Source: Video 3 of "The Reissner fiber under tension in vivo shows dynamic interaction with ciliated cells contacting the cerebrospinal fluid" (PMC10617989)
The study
The authors image the Reissner fiber, an acellular thread lying in the cerebrospinal fluid of the spinal cord's central canal, in living zebrafish larvae, and study its physical behaviour and its relation to the ciliated cells lining the canal.

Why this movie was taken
It belongs to the basic description of the fiber in the live animal. Most recordings use larvae paralyzed with alpha-bungarotoxin; this one shows a live, unparalyzed Tg(sspo:sspo-GFP) larva for comparison with paralyzed and fixed ones. Larvae are 3 days post fertilization, mounted on their side in agarose. GFP tags SCO-spondin, the protein that forms the fiber; in this movie the signal appears dark on a light background. Single panel, sagittal plane, rostral left, dorsal top. Acquired at 10 Hz for 30 s and replayed in real time; the printed clock runs from 00:00 to 00:29. The file repeats frames (about 301 distinct of 900). Scale bar 10 µm.

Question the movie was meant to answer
What do the fiber and the field of view do over time in a larva that has not been paralyzed, and can the fiber's own motion be measured in such a recording?

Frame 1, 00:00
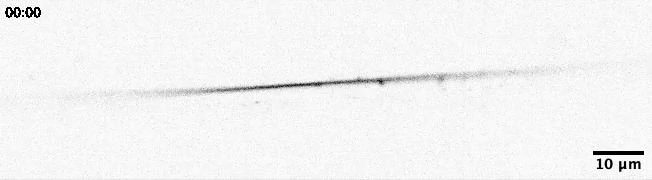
SCO-spondin, a giant glycoprotein secreted into the cerebrospinal fluid by the subcommissural organ and, in the embryo, the floor plate, assembles into the Reissner fiber, a continuous acellular thread running down the brain ventricles and the spinal central canal. Ciliated cells line the canal, unlabelled and invisible here. Their motile cilia help drive fluid flow, and work in zebrafish shows that cilia are needed for the fiber to form. The fiber in turn is required for a straight body axis and for normal mechanosensory responses of the CSF-contacting neurons next to it.

Without bungarotoxin, the neuromuscular junctions still work, so muscle contraction can move the spinal cord and the fiber with it. The test is whether the fiber's own small displacements, from cilia, flow or tension, can be separated from that.

At this moment the fiber is one unbroken, nearly straight thread, consistent with tension, though one still image cannot prove it. Its middle 40 µm or so is sharp; the paler, broader ends probably lie out of focus rather than containing less SCO-spondin. A dense SCO-spondin-GFP spot on its ventral side, perhaps an attached aggregate, offers a landmark for axial movement. Fainter specks lie ventral to it, possibly SCO-spondin in the canal or in floor plate cells.

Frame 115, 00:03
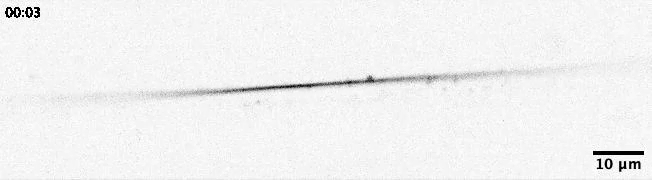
The fiber is sliding lengthwise toward the head through the canal. The dense SCO-spondin spot and a fainter one caudal to it both travel about 2.4 µm rostrally, roughly 0.6 µm/s and slowing somewhat, keeping their spacing, while ventral specks off the fiber move less than 0.2 µm. So the specks probably sit on the canal floor or in its cells, and the tissue in view is not simply drifting. In other work, bulk fiber transport runs caudally as SCO-spondin is added at the head end (PMC8487547), so a headward slide is unlikely to be growth. A weak contraction or relaxation elsewhere in the body, or a change in fiber tension, could cause it.

The dense spot swings from the ventral to the dorsal side early on, stands out as a short tuft, then shortens, while its neighbour stays ventral. That supports an aggregate attached by a flexible tether, perhaps pushed by cilia or flow, more than rigid rotation of the whole fiber, though local twisting remains possible. The fiber stays straight and unbroken throughout.

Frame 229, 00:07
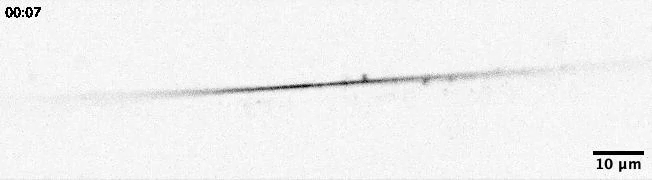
The fiber's slide toward the head has mostly paused, then resumed more weakly. For about the first two seconds the dense SCO-spondin spot and its caudal neighbour hold nearly still; both then shift rostrally in small steps, by roughly 0.5 to 1 µm, while the specks ventral to the fiber barely move. Slip relative to the canal therefore continues, but unevenly, which fits small muscle-driven changes in body shape or tension passed along the fiber better than steady transport. No contraction is visible here to confirm that.

The dense spot also changes orientation: it flattens against the fiber, then rises dorsally as a narrow tuft about 1 µm tall, while its neighbour projects more clearly ventrally by the end. Cilia or local flow could be pushing a flexible attachment, but axial twisting, or a change in focus, would also bring opposite projections into view, so my earlier preference for a tether was too strong.

The fiber looks straight, yet it trembles dorsoventrally by about 0.08 µm (standard deviation, 0.4 µm peak to peak). The brightest ventral speck shows no matching movement above its roughly 0.04 µm uncertainty, so while the larva is quiet this small motion belongs to the fiber, perhaps driven by cilia or flow.

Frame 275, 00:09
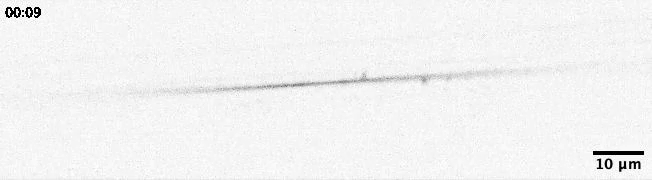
The larva is probably starting a muscle contraction that throws the spinal cord, and the fiber with it, sideways. For about a second and a half before that the system is quiet: the dense SCO-spondin spot and its caudal neighbour shift by no more than about 0.3 µm, so the slide toward the head has all but stopped, and the two keep their opposite dorsal and ventral projections, with no further turn.

Then, within about a tenth of a second, the fiber loses much of its signal while faint parallel streaks appear dorsal to it, some roughly 8 µm away. SCO-spondin cannot vanish that fast, and bleaching would not create new lines. More likely the fiber spent part of a single exposure at rest and part sweeping dorsally. The ventral specks fade too, consistent with the whole cord moving. This jump far exceeds the earlier slides, so small fiber-specific motion is not readable here.

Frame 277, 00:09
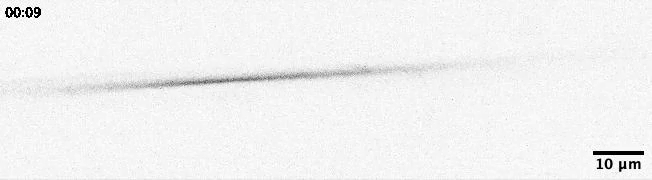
The muscle contraction has probably carried the whole spinal cord, with the fiber inside it, to a new position. Within a fraction of a second the faint dorsal streaks are gone and the SCO-spondin fiber is a single thread again, about 2 µm dorsal to its previous line. It is still straight and unbroken at nearly the same angle, so this stretch was translated rather than visibly bent.

The sharpest part of the fiber now lies roughly 15 µm closer to the head. The two landmark spots have not clearly travelled that far: only blurred densities remain near their former places. The body has therefore probably also shifted or tilted across the focal plane, bringing a different stretch into focus, instead of the fiber sliding 15 µm. The ventral specks are lost too, which fits whole-tissue movement.

The fiber evidently survives the jerk intact, but without sharp spots or canal references its own motion cannot be separated from the body's here.

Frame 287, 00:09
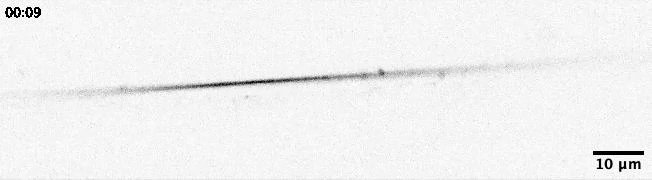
The spinal cord is probably recoiling as the contraction ends, bringing the Reissner fiber back with it. Within about a tenth of a second the fiber is again a single, sharp SCO-spondin thread, roughly 0.5 µm ventral to where the jerk had left it, and its sharpest stretch shifts caudally, as expected if the body tilts back through the focal plane.

The dense spot and its neighbour then drift about 1.6 µm caudally in a fifth of a second, while two ventral specks shift about 1 µm the same way, so most of this drift is shared with the tissue.

The jerk as a whole, however, has displaced fiber and canal in opposite directions. Compared with just before it, the landmarks now lie about 3 µm farther caudal, while the specks lie about 2 µm closer to the head. The fiber has therefore slipped roughly 5 to 6 µm caudally inside the canal, probably because bending changed the path it must follow.

The spot still projects dorsally and its neighbour ventrally, and their spacing is unchanged within error, so no lasting twist, detachment or stretch is resolved.

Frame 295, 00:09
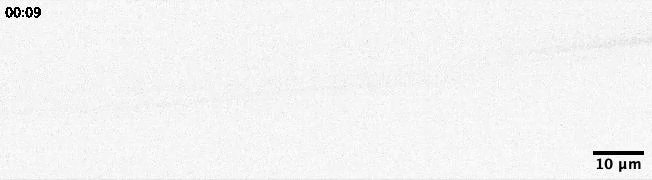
The larva has probably contracted its muscles again, this time throwing the spinal cord and Reissner fiber mostly out of the focal plane. At first the system is almost settled: the dense SCO-spondin spot and the ventral speck shift caudally by at most about 0.4 µm. The fiber then dims while faint parallel streaks appear roughly 5 to 11 µm dorsal to it, the same doubling that opened the first jerk, and a moment later the in-focus thread and both landmarks are gone.

What remains is a blurred caudal stretch about 2 to 3 µm dorsal to the old line and a fainter rostral trace ventral to it. They could mean the cord has tilted or bent, or be two positions blurred into one exposure. Nothing here indicates breakage.

My previous note was premature in saying the contraction was ending; that return was probably a lull within a bout. Fiber-specific motion cannot be measured at this moment.

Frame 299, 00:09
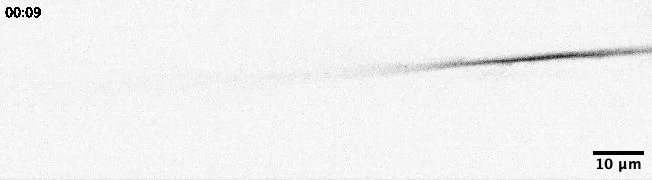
The spinal cord has probably swung part of the way back through the focal plane, still within the same bout of muscle contraction and now tilted, and the Reissner fiber has been thrown caudally along the canal. Within a fraction of a second, the SCO-spondin fiber returns as a single thread. It is sharp only over roughly 30 µm of its caudal part and broadens and fades toward the head. That gradient fits a fiber slanting out of focus, not one losing protein. In the first jerk the sharpest stretch moved rostrally; now it lies well caudal, so the body has probably tilted the other way, perhaps through alternating left-right contraction, though this view cannot show which muscles fired.

Blurred bumps in the usual order, probably the dorsal tuft and its ventral neighbours, lie roughly 13 to 15 µm caudal to where the landmarks were last seen, just before this jerk. No canal speck is clear, so slip cannot yet be separated from displacement of the cord, but a shift this large far exceeds any tissue movement resolved so far.

The caudal fiber lies about 1 µm more ventral than the blurred traces just before, and it is continuous where it can be seen, supporting displacement without breakage.

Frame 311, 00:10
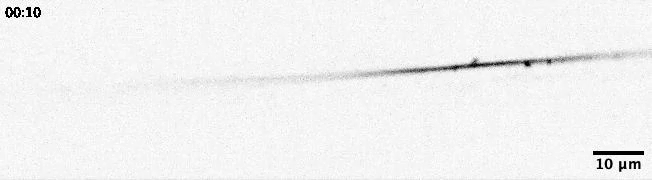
The spinal cord is probably settling back toward its resting posture as the contraction bout subsides, but the Reissner fiber has been left far caudal and slightly shortened. Within about a third of a second the fiber moves roughly 0.5 µm ventrally, and its sharpest stretch shifts about 13 µm toward the head, as the body tilts through the focal plane. The SCO-spondin landmarks move the opposite way, about 2.5 to 3.5 µm caudally, and nearly stop by the end.

The dorsal tuft, the dense ventral spot and a smaller third spot are sharp again in their usual order and orientation, so no lasting twist or detachment is seen. They lie about 18 µm caudal to where they were half a second earlier, before this jerk. Body tilt moves the focus but cannot carry fixed spots that far, so the fiber itself has been shifted along the body.

The tuft and its neighbour are now only about 10.3 µm apart, against 11.8 µm before. Tilt strong enough to foreshorten them by an eighth would leave much less than the observed 30 µm of fiber in focus, so the stretch has probably lost tension and recoiled. A faint ventral speck drifts slightly caudally as the cord settles.

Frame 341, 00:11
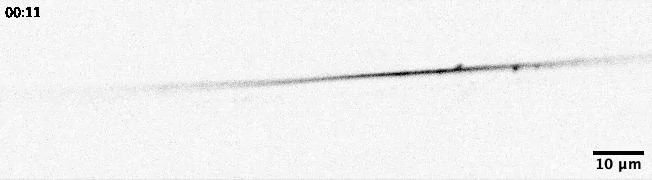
The Reissner fiber now slides back toward the head while the canal around it recoils the other way. Over about a second the ventral SCO-spondin spot and the smaller one beyond it move roughly 2.2 µm rostrally at a fairly steady pace, and the fiber sinks about 0.5 µm ventrally. Meanwhile faint specks ventral to the fiber drift about 1.3 µm caudally, slowing as they go. If these specks mark the canal floor, fiber and tissue are moving in opposite directions, with roughly 3.5 µm of slip between them, so whole-body recoil alone cannot carry the fiber. The cord is probably relaxing after the bout while tension from farther rostral draws the fiber back.

The dorsal tuft advances about 0.6 µm more than its neighbour, so their spacing grows from about 10.3 to 11 µm. This is probably re-stretching of the shortened fiber, because the spacing of the canal specks stays constant.

The sharpest stretch shifts about 11 µm rostrally, several times farther than the spots, and the caudal spots dim, so the body is still tilting through the focal plane. The drift has the same direction as the opening slide but is about four times faster. The fiber stays continuous.

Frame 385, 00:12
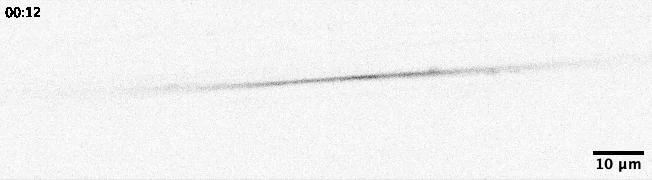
The Reissner fiber keeps sliding toward the head within the canal, then the larva probably begins another muscle contraction. Over about 1.2 seconds the dorsal SCO-spondin tuft and its ventral neighbour move roughly 3 µm rostrally, fastest at first, while specks ventral to the fiber creep about 0.5 µm caudally. If these specks mark the canal floor, this is slip relative to the tissue, best explained by tension or changing body curvature elsewhere pulling the fiber along. The pair's spacing also grows by about half a micrometre, to nearly its value before the bout, so this stretch is still lengthening as it is drawn back.

The tuft also flattens into a compact spot and rises again within about a second, while its neighbour stays ventral. This favours a flexible attachment moved by cilia or flow over twisting of the fiber.

In the last tenth of a second the fiber abruptly dims, its landmarks blur and jump about another 1 to 1.5 µm rostrally, and very faint parallel streaks appear dorsally. This is the doubling that opened the earlier jerks, so axial slip becomes unreadable again.

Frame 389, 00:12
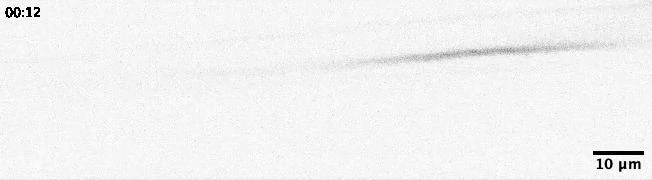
The larva's second bout of muscle contraction is probably now throwing the spinal cord dorsally and tilting it, with the Reissner fiber carried along. Within a fraction of a second the whole visible SCO-spondin thread sits about 3 µm more dorsal, and its sharpest stretch lies roughly 25 µm farther caudal. A jump that large and fast fits a different part of the fiber coming into focus, as in the first bout, not the fiber sliding that far.

A faint second line runs about 7 µm dorsal to the fiber and nearly parallel to it. It is probably the same fiber caught at another position during the sweep, within one exposure, not a second thread.

The fiber also looks slightly arched where it is sharpest. The cord may be bending there, though movement during the exposure could give the same shape. The tuft, its ventral neighbour and the canal specks are too blurred to follow, so slip within the canal cannot be measured. The fiber remains continuous where it is in focus.

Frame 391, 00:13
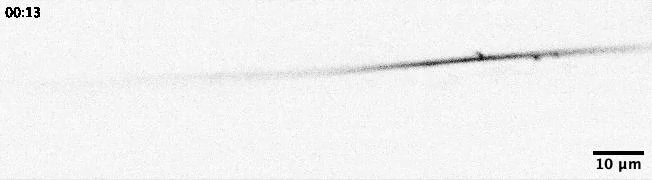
The spinal cord is probably recoiling as the second contraction bout eases, returning the Reissner fiber toward the focal plane but leaving it displaced caudally once more. Within about a tenth of a second, the SCO-spondin thread sharpens and settles roughly 1 µm ventrally, while its sharpest stretch moves several micrometres toward the head. Its rostral part still fades steadily, so the cord probably remains tilted.

The faint parallel line is gone, supporting a doubled image rather than a second fiber. The slight arch has also eased: it was either a brief bend or motion blur.

The dorsal tuft, now leaning headward, reappears with its ventral neighbour about 11 µm caudal to it and the smaller third spot beyond. Their familiar order and opposite projections argue against breakage, detachment or lasting twist. All three lie about 8 µm caudal to where they were before this bout, undoing most of the headward slide since the previous one. The tuft and its neighbour are also about 0.5 µm closer together, so the fiber has probably shortened again by a few percent as it was released. No canal speck is distinct at this moment, so how much of the shift is slip through the canal cannot be read directly.

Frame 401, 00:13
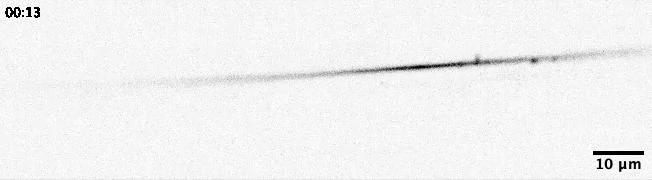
The spinal cord is probably still recoiling after the second contraction bout, and the Reissner fiber is already starting back toward the head. Within a fraction of a second, the dorsal SCO-spondin tuft and its ventral neighbour sink together by about 0.5 to 0.8 µm and move about 0.5 µm toward the head, so my last note's "settles" was premature. A faint speck ventral to the fiber, once visible, moves a few tenths of a micrometre caudally instead, as expected if the canal wall relaxes one way while the fiber slips the other. The sharpest stretch moves roughly 6 to 8 µm rostrally, far more than the landmarks, so the body is still tilting through the focal plane. The shallow bend in the rostral fiber also eases slightly.

The tuft goes from leaning headward to nearly upright: its base advances while its tip stays almost in place. A flexible projection lagging behind the fiber in the cerebrospinal fluid could do this, as could contact with cilia. Its neighbour stays ventral, so twisting of the whole fiber is not needed.

The landmark spacing is unchanged within error over this short interval, so no further change in fiber length is resolved.

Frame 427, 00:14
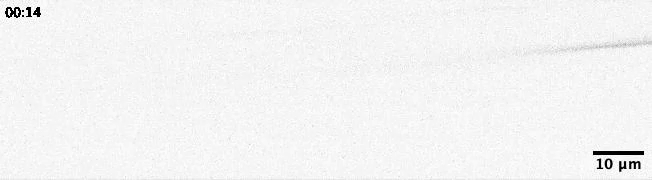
The larva is probably starting a third bout of muscle contraction, after the Reissner fiber has slid farther toward the head. Over about half a second the dorsal SCO-spondin tuft and its ventral neighbour move roughly 2 µm rostrally, while a faint ventral speck drifts about 0.8 µm caudally, so the fiber is still slipping through a canal that recoils the other way. The landmarks then cover another 1.5 µm in about 0.2 s, roughly twice as fast, keeping their spacing within error. The sharpest stretch travels with them, so tilt contributes less than before. Passive recoil would be expected to slow; this acceleration suggests contraction was already building elsewhere, as may also have happened before the second jerk.

The tuft's tip trails slightly caudally as its base advances, then the tuft lowers toward the fiber, compatible with a flexible projection dragging through fluid, though blur contributes.

The cord then jerks out of focus. Only a caudal stretch of fiber remains visible, about 2 µm dorsal to its previous line, with faint doubled streaks farther dorsally. From that moment slip along the canal is unmeasurable, and nothing indicates breakage.

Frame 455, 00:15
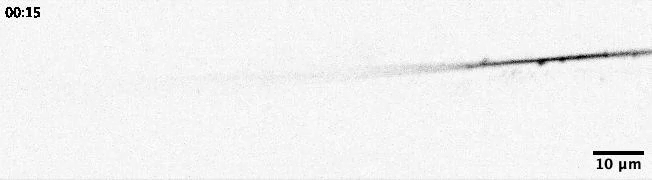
The spinal cord is probably recoiling after the third jerk, which has again thrown the Reissner fiber caudally, and the fiber is starting to slide back toward the head inside the canal. It returns almost at once as a single sharp SCO-spondin thread, and its caudal part sinks about 1 µm over the next three-quarters of a second.

The tuft and its ventral neighbours reappear in their usual order, about 8 to 10 µm caudal to where they were last seen. Tuft and neighbour are about 10.5 to 10.8 µm apart, roughly half a micrometre closer than just before, so this stretch has probably shortened as it lost tension.

After a brief pause they move about 2 µm rostrally. Ventral specks, sharper than before along the caudal stretch, move about 1 µm caudally over the same time. If these mark the canal wall, the fiber slips about 3 µm relative to tissue that is recoiling the opposite way; recoil of this stretch alone would carry both together. Tension elsewhere along the fiber, or continuing body deformation, could drive the slide.

The rostral fiber still fades, so the body remains tilted. Nothing suggests breakage or lasting twist.

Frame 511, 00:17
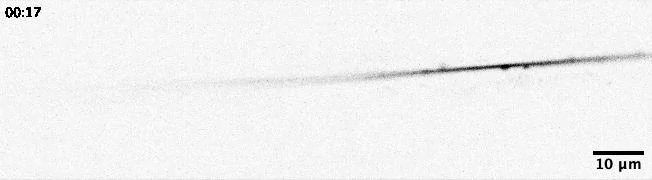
The Reissner fiber makes its longest readable slide so far, genuine slip inside the central canal. Over roughly 2 seconds the ventral SCO-spondin spot and the smaller one beyond it move about 7 µm toward the head, at 2.5 to 4.5 µm/s with some unevenness. Meanwhile all the ventral specks that can be followed drift about 1.5 µm caudally, more and more slowly. Canal and fiber are thus relaxing in opposite directions, giving about 8.5 µm of slip. The cord is probably recovering its shape while tension elsewhere draws the fiber back.

The fiber also sinks up to about 1 µm along its caudal part, and its focus moves farther rostrally than the spots as its caudal end fades, so the body keeps tilting.

The tuft gains about 0.8 µm on its ventral neighbour, and a faint projection farther caudal falls behind that neighbour by a similar amount. Both segments lengthen by about 5 to 7%, while the spacing of the specks hardly changes. This is better explained by re-stretching of the fiber than by the tuft leaning headward. The two ventral spots are too close together to show it.

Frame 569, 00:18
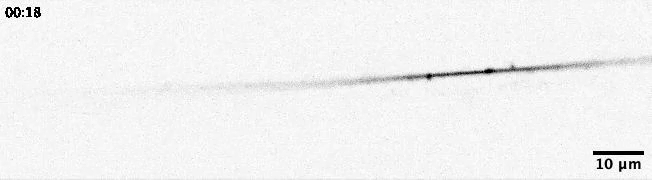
The Reissner fiber is probably rotating about its long axis while it slides toward the head and slows. All three SCO-spondin landmarks move about 3 µm rostrally, roughly 2 µm in the first second and 1 µm in the next, with nearly stable spacing, so little further stretching is resolved. The specks ventral to the fiber drift slowly the other way, about 0.8 µm caudally, so the slip in the canal continues as the tissue recoils.

During the slower phase the dorsal tuft lowers onto the fiber and ends ventral, the dense ventral spot moves onto the axis or slightly dorsal, and the small third spot crosses from ventral to dorsal. This coordinated exchange fits a partial turn of the fiber better than separate attachments being pushed by cilia or flow, so I dismissed twisting too readily earlier. Bending of individual tufts or a focus change may contribute, and what drives the turn is unknown; residual torsion or asymmetric flow are guesses.

The fiber sinks about 0.7 µm and stays straight and continuous, with no new large jerk.

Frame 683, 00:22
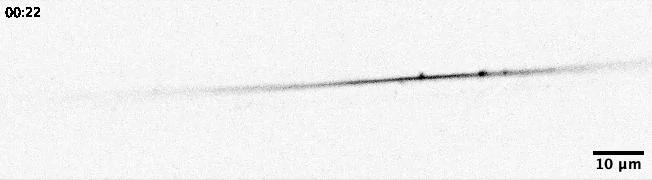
The Reissner fiber has almost stopped sliding and shows no further jerk, so muscle contraction is probably quiet and whatever drew it toward the head is running down. Over nearly 4 seconds the three SCO-spondin landmarks creep only about 1.3 µm rostrally, roughly 0.35 µm/s, with spacing nearly unchanged. The faint ventral specks creep about 0.5 µm caudally, so this is still slip in the canal.

The fiber's turn quickly reverses: within about 1.3 seconds the tuft moves from ventral to dorsal while the dense spot and the small third spot move ventrally. A shared swing this way and back supports torsional rocking over a one-way unwinding of residual torsion. Later the dense spot returns to the axis while the tuft stays dorsal, so individual attachments, or focus, also contribute. Fluctuating flow or cilia could drive both.

The fiber sinks 0.2 to 0.4 µm and its focus creeps rostrally, so slow body tilt continues. On top of that, it trembles dorsoventrally by about 0.08 µm (standard deviation) from moment to moment. The sinking is slow and the tremor fast, so in this calm stretch the two can be told apart.

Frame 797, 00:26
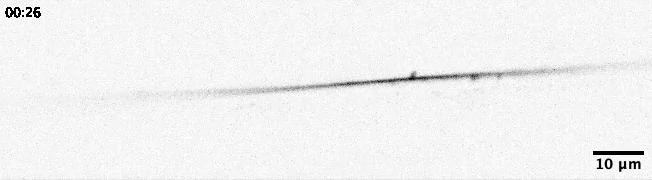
The Reissner fiber is creeping toward the head again, and muscle contraction still seems quiet, with no jerk, blur or doubling. The SCO-spondin tuft and its ventral neighbour move together by about 1.6 µm in nearly 4 seconds, their spacing unchanged. Most of this comes late: roughly 0.3 µm/s at first, approaching 0.9 µm/s at the end. My claim that the pull was running down was therefore premature; tension or posture elsewhere is probably still changing. Faint ventral specks show no matching shift, so slip in the canal remains likely.

Within about 1.3 seconds the dense spot swings ventrally and stays there, and the small third spot follows. The tuft stays dorsal but flattens and rises twice, so a partial turn of the fiber may be combined with independent bending of the tuft, perhaps by flow or cilia.

The fiber barely sinks. Its focus moves rostrally by about 3 µm and the two caudal spots fade, suggesting slow body tilt rather than loss of protein.

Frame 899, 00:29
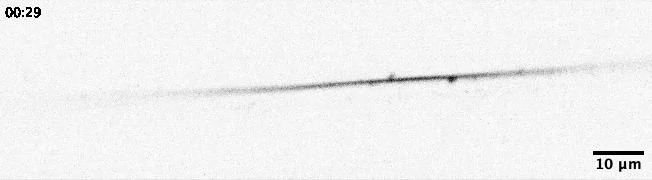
The Reissner fiber slides toward the head faster than in the last two intervals, so something beyond this stretch, probably changing body posture or tension, is still drawing it through the canal. Over about 3.4 seconds, the dorsal SCO-spondin tuft and its ventral neighbour each move roughly 4.4 µm rostrally, about 1.3 µm/s with modest unevenness. Their spacing holds, so no stretching is resolved. The faint specks ventral to the fiber stay in place within about 0.3 µm, supporting slip rather than tissue drift. No jerk follows, so absence of jerks never meant, as I implied, that muscle was quiet; slow contraction remains possible.

The neighbour swings onto the axis, then returns ventral within about a second, while the tuft stays dorsal. That favours local bending by flow or cilia over a whole-fiber turn.

The fiber ends straight and unbroken, still trembling dorsoventrally by about 0.1 µm (standard deviation). Between jerks, then, both its slip past the specks and its fast tremor can be followed; slow drifts remain mixed with body posture, and the jerks interrupt the record, which is where paralysis helps.

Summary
The Reissner fiber, a continuous SCO-spondin thread in the cerebrospinal fluid of the central canal, stays nearly straight and unbroken wherever it is in focus, consistent with tension. From 00:00 to 00:09 it slides about 3 µm headward past nearly still ventral specks, presumed to mark the canal floor. Three bouts of jerks (00:09–00:10, 00:12, 00:14), probably muscle contractions, then shift and tilt the cord and throw the fiber caudally along the canal, by about 20, 8 and 8–10 µm. Between and after bouts it slides back headward, while the specks, displaced 2 to 3.5 µm headward, recoil caudally. Fiber and canal therefore relax in opposite directions.

The landmarks lie about 26 µm caudal of their 00:09 position just after the third bout, and about 23 µm at 00:15. They then slide about 18 µm headward, ending about 2 µm caudal of where they began but 5 µm caudal of their 00:09 position. The specks end about 1 µm headward of their start. Slow recovery from displacement during the bouts explains most of this, although the late speeding-up (about 00:26) does not fit simple relaxation.

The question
The field is unstable in an unparalyzed larva: jerks double, blur and defocus the fiber (00:09, 00:12, 00:14), and different stretches are sharp at 00:00, 00:15 and 00:29. During jerks the fiber's own motion is unreadable. Between them it can be measured. Landmarks against specks give axial slip. The fiber also trembles dorsoventrally by about 0.08 to 0.1 µm (standard deviation), with no matching movement of the sharpest speck before 00:09. Measured the same way, the companion paralyzed larva gives about 0.07 µm and the fixed one about 0.01 µm, so the tremor is not an effect of paralysis or of the measurement. Slow sinking and tilt remain mixed with posture. Each condition is one recording, and muscle is not imaged, so contraction as the cause is inferred.

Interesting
1. *Reversible axial slip.* The fiber shifts tens of micrometres along the canal during jerks and recovers mostly, not fully, over about 14 s. Confidence is fairly high that it slips, because the pattern of spots matches before and after each bout and the specks move the other way; the cause is a guess. Test with a second-colour canal label, fast volumetric imaging and evoked contractions, with and without paralysis.

2. *Transient shortening.* The tuft and its neighbour are 11.8 µm apart at rest, but about 10.3 µm after the first bout and 11.0 and 10.8 µm after the others, returning to 11.5–11.9 µm as the fiber slides back. Spacing among specks hardly changes, and the sharp span is too long for tilt to explain this, so the fiber probably loses tension and is re-stretched. In the companion laser-cut recording the fiber leaves the field after the cut, as expected under tension. Confidence is moderate. Test by photobleaching evenly spaced marks and tracking them at high speed.

3. *Swinging attachments.* SCO-spondin spots switch between dorsal and ventral, together around 00:18 but separately later. Torsional rocking and local bending by cilia or flow could both contribute. Confidence is low, because focus changes mimic turning. Test with volumetric imaging of fiber and cilia in paralyzed larvae, comparing normal with acutely impaired ciliary beating.

